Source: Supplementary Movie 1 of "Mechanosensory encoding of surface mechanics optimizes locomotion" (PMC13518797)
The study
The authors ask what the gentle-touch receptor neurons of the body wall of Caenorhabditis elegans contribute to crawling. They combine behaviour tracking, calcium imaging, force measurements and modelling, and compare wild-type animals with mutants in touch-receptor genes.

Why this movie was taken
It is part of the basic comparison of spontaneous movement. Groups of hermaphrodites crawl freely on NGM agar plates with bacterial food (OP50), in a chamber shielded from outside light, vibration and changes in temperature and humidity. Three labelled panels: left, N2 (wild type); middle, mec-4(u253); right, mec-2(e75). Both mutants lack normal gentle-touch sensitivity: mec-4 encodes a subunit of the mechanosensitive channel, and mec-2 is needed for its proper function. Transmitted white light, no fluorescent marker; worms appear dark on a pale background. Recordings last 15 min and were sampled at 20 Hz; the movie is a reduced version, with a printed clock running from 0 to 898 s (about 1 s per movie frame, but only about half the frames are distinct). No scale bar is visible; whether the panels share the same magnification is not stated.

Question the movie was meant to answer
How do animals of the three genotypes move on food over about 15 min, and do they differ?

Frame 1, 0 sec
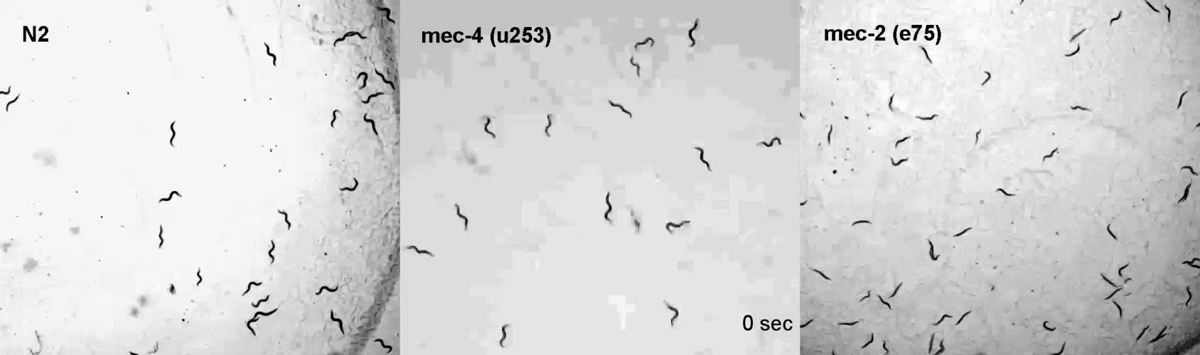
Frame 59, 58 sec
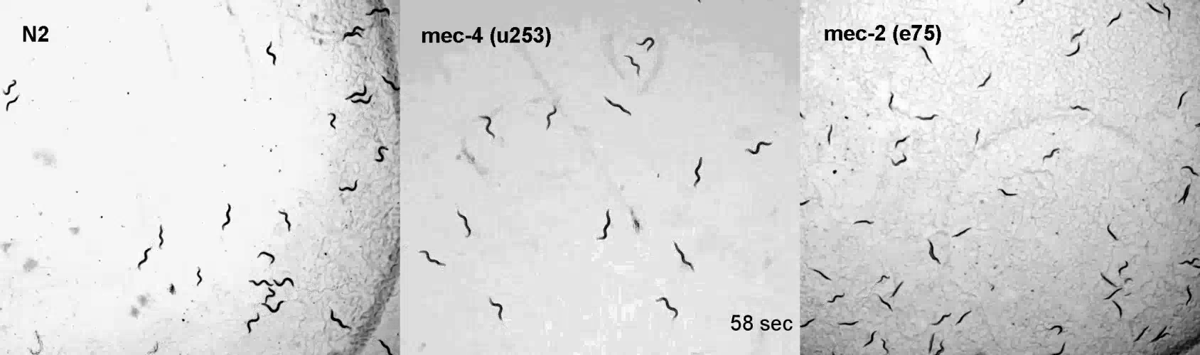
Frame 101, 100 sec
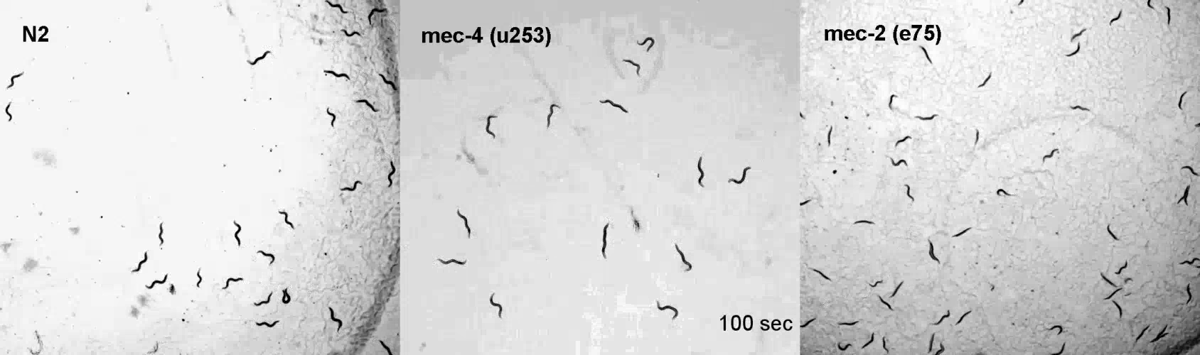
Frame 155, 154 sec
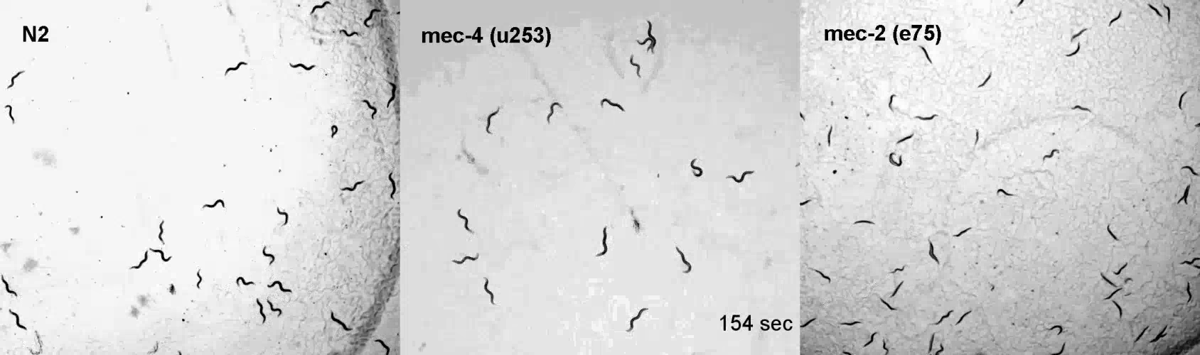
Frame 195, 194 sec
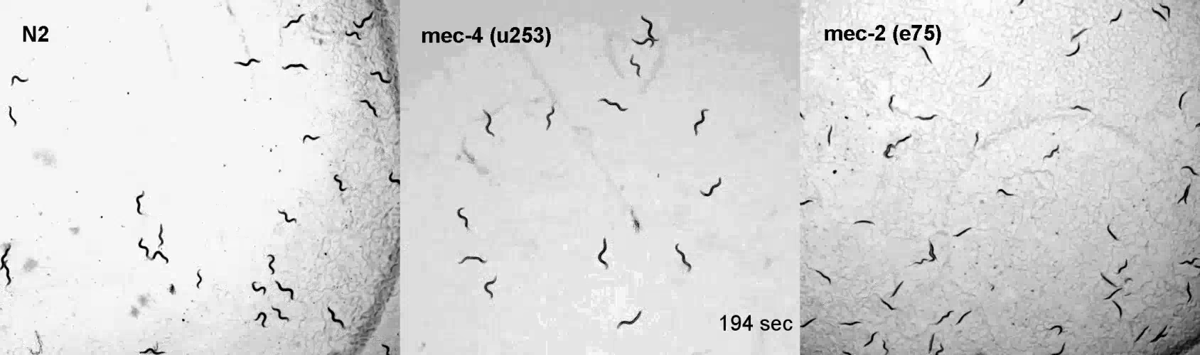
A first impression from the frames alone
Two touch-insensitive genotypes crawl very differently: mec-2 is nearly still, mec-4 is close to N2. Frames: most mec-2 worms keep their place and posture for 15 min, while mec-4 worms travel, turn and disperse much like N2. My earlier approximate tracking put worms moving more than a body length per minute in about 1% of windows for mec-2, 9% for mec-4 and 11% for N2. Established: both genes are needed for the same gentle-touch channel, and MEC-2 is also expressed outside the touch neurons. Inference: loss of the channel current alone does not explain the stillness. A MEC-2 role elsewhere, a background mutation, or age, food and crowding differences could. Each genotype is one group, so the cause is open.

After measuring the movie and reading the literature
Mec-2 worms mostly stay put on food
In one 15-minute movie on food, 28 of 46 mec-2(e75) worm blobs never left their place while mec-4(u253) worms travelled about as much as normal worms, but the paper already plots mec-2 as slowest, another paper calls this strain notoriously lethargic, and one plate per strain cannot show the cause.

What cannot be tested comes first: there is one plate per genotype, no other movie is listed with mec-2, and age, lawn and density are not matched. The cause of the difference is therefore open.

What is seen is clear. In the mec-2(e75) panel 28 of 46 worm blobs never left their place in 15 minutes, against 1 of 15 for mec-4(u253) and 2 of 23 for N2, some of the latter being debris. Net movement above one body length per minute occurred in 0.9% of mec-2 windows, 14.2% of mec-4 and 12.6% of N2, with the same order of difference in raw pixels. Mean speed was about five times lower in mec-2 than in mec-4, while mec-4 and N2 could not be told apart. These intervals come from track fragments within one plate.

The panel is neither frozen nor drifting, and isolated mec-2 worms are as slow as crowded ones. Travel bouts came from only 5 of 58 mec-2 tracks, against 21 of 32 and 40 of 84. Several measurements limit the reading. Speed within mec-2 bouts is hard to judge, because the bout threshold compresses the medians and the maximum is lower than in the other panels. mec-2 worms are shorter in pixels, straighter and denser, and smaller N2 blobs are also slower. Magnification is adjustable and unstated, so a stage difference is neither shown nor excluded.

The source paper reports lethargy in all its mec mutants and cites this movie. Supplementary Fig. 1b plots mec-2 hermaphrodites near zero and below mec-4 (p = 0.01); Supplementary Fig. 1a separates them weakly (0.04 and 0.07). Only the caption of main Fig. 1 was available to me. The paper finds mec-4 slower than N2, so this mec-4 plate does not represent the pooled data.

The nearest paper, PMC12284166, calls mec-2(e75) notoriously lethargic, especially with bacteria, and could test the nonsense mutant u37 where e75 was too lethargic. PMC8934639, in contrast, describes mec-2 loss-of-function mutants generally as lethargic with trace food.

I give 0.60 to a genetic property of the mec-2(e75) strain beyond loss of MEC-4 current (allele or background 0.42, MEC-2 outside the channel 0.18), 0.22 to unmatched plates, 0.13 to plate spread with a shared mechanism, and 0.05 to artefact. The finding is real in this movie, already plotted and already known for the strain; what remains is a caution about reading this single mec-4 plate as typical and about using e75 as a stand-in for touch loss.

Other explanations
Exclusive with the 0.60 above; all sum to 1.
1) Stage, lawn or crowding differences between plates alone: 0.22. For: mec-2 worms shorter in pixels, straighter, denser; smaller N2 blobs also slower. Against: isolated mec-2 worms as slow as close ones (0.0027, 0.0026 BL/s); the paper's own plot agrees; magnification is adjustable and unstated, so pixels do not give age; Methods state synchronised young adults. Lethargus at a moult belongs here and is untested.
2) Both genes act only through the touch channel; the difference is plate-to-plate spread and this mec-4 plate is unusually active: 0.13. For: mec-4 equals N2 here although the paper finds mec-4 slower; weak p values in Supp. Fig. 1a. Against: Supp. Fig. 1b.
3) Display artefact (slower mec-2 clock, frozen video): 0.05. For: mec-2 maximum travel speed is lower. Against: no frozen or drifting frames, and most mec-2 blobs keep their place for the whole movie, which only a very much slower clock could give. Time base was not measured independently.

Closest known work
Nearest: PMC12284166 (opened): same strain CB75 mec-2(e75), lethargic especially with bacteria, u37 testable where e75 was not, e75 judged possibly unsuitable for behaviour; no speed tracking or mec-4 comparison in the passages read. PMC13518797 (source, opened): same strains and assay, mec-2 below mec-4. PMC8934639 (opened): mec-2 loss-of-function mutants lethargic with trace food; MEC-2B in AWB/AWC; no mec-4 locomotion comparison found. PMC10035767 (opened): most mec-2 worms leave the origin in off-food chemotaxis assays. PMC4712962 (opened): Mec mutants including mec-4(u253) reverse less on food and slow on food like wild type; mec-2 not found. PMC4495980, PMC7010410, PMC10635833 (opened): nothing found on mec-2(e75) locomotion on food. Left as new: only the numbers for this one movie; the cause of the gap is an open question, not a result.

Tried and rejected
Frozen or drifting mec-2 panel: rejected. Body-length scaling: raw pixels agree. Crowding within the mec-2 plate: no effect seen. Gradual immobilisation: rejected; mec-2 speed rises slightly. My earlier claim that mec-2 worms travel at near-normal speed is withdrawn: the bout medians are threshold-compressed and maxima are lower. Stage: not testable; width is about 2.5 px in every panel, so width-to-length ratio is uninformative. Other movies: not comparable.

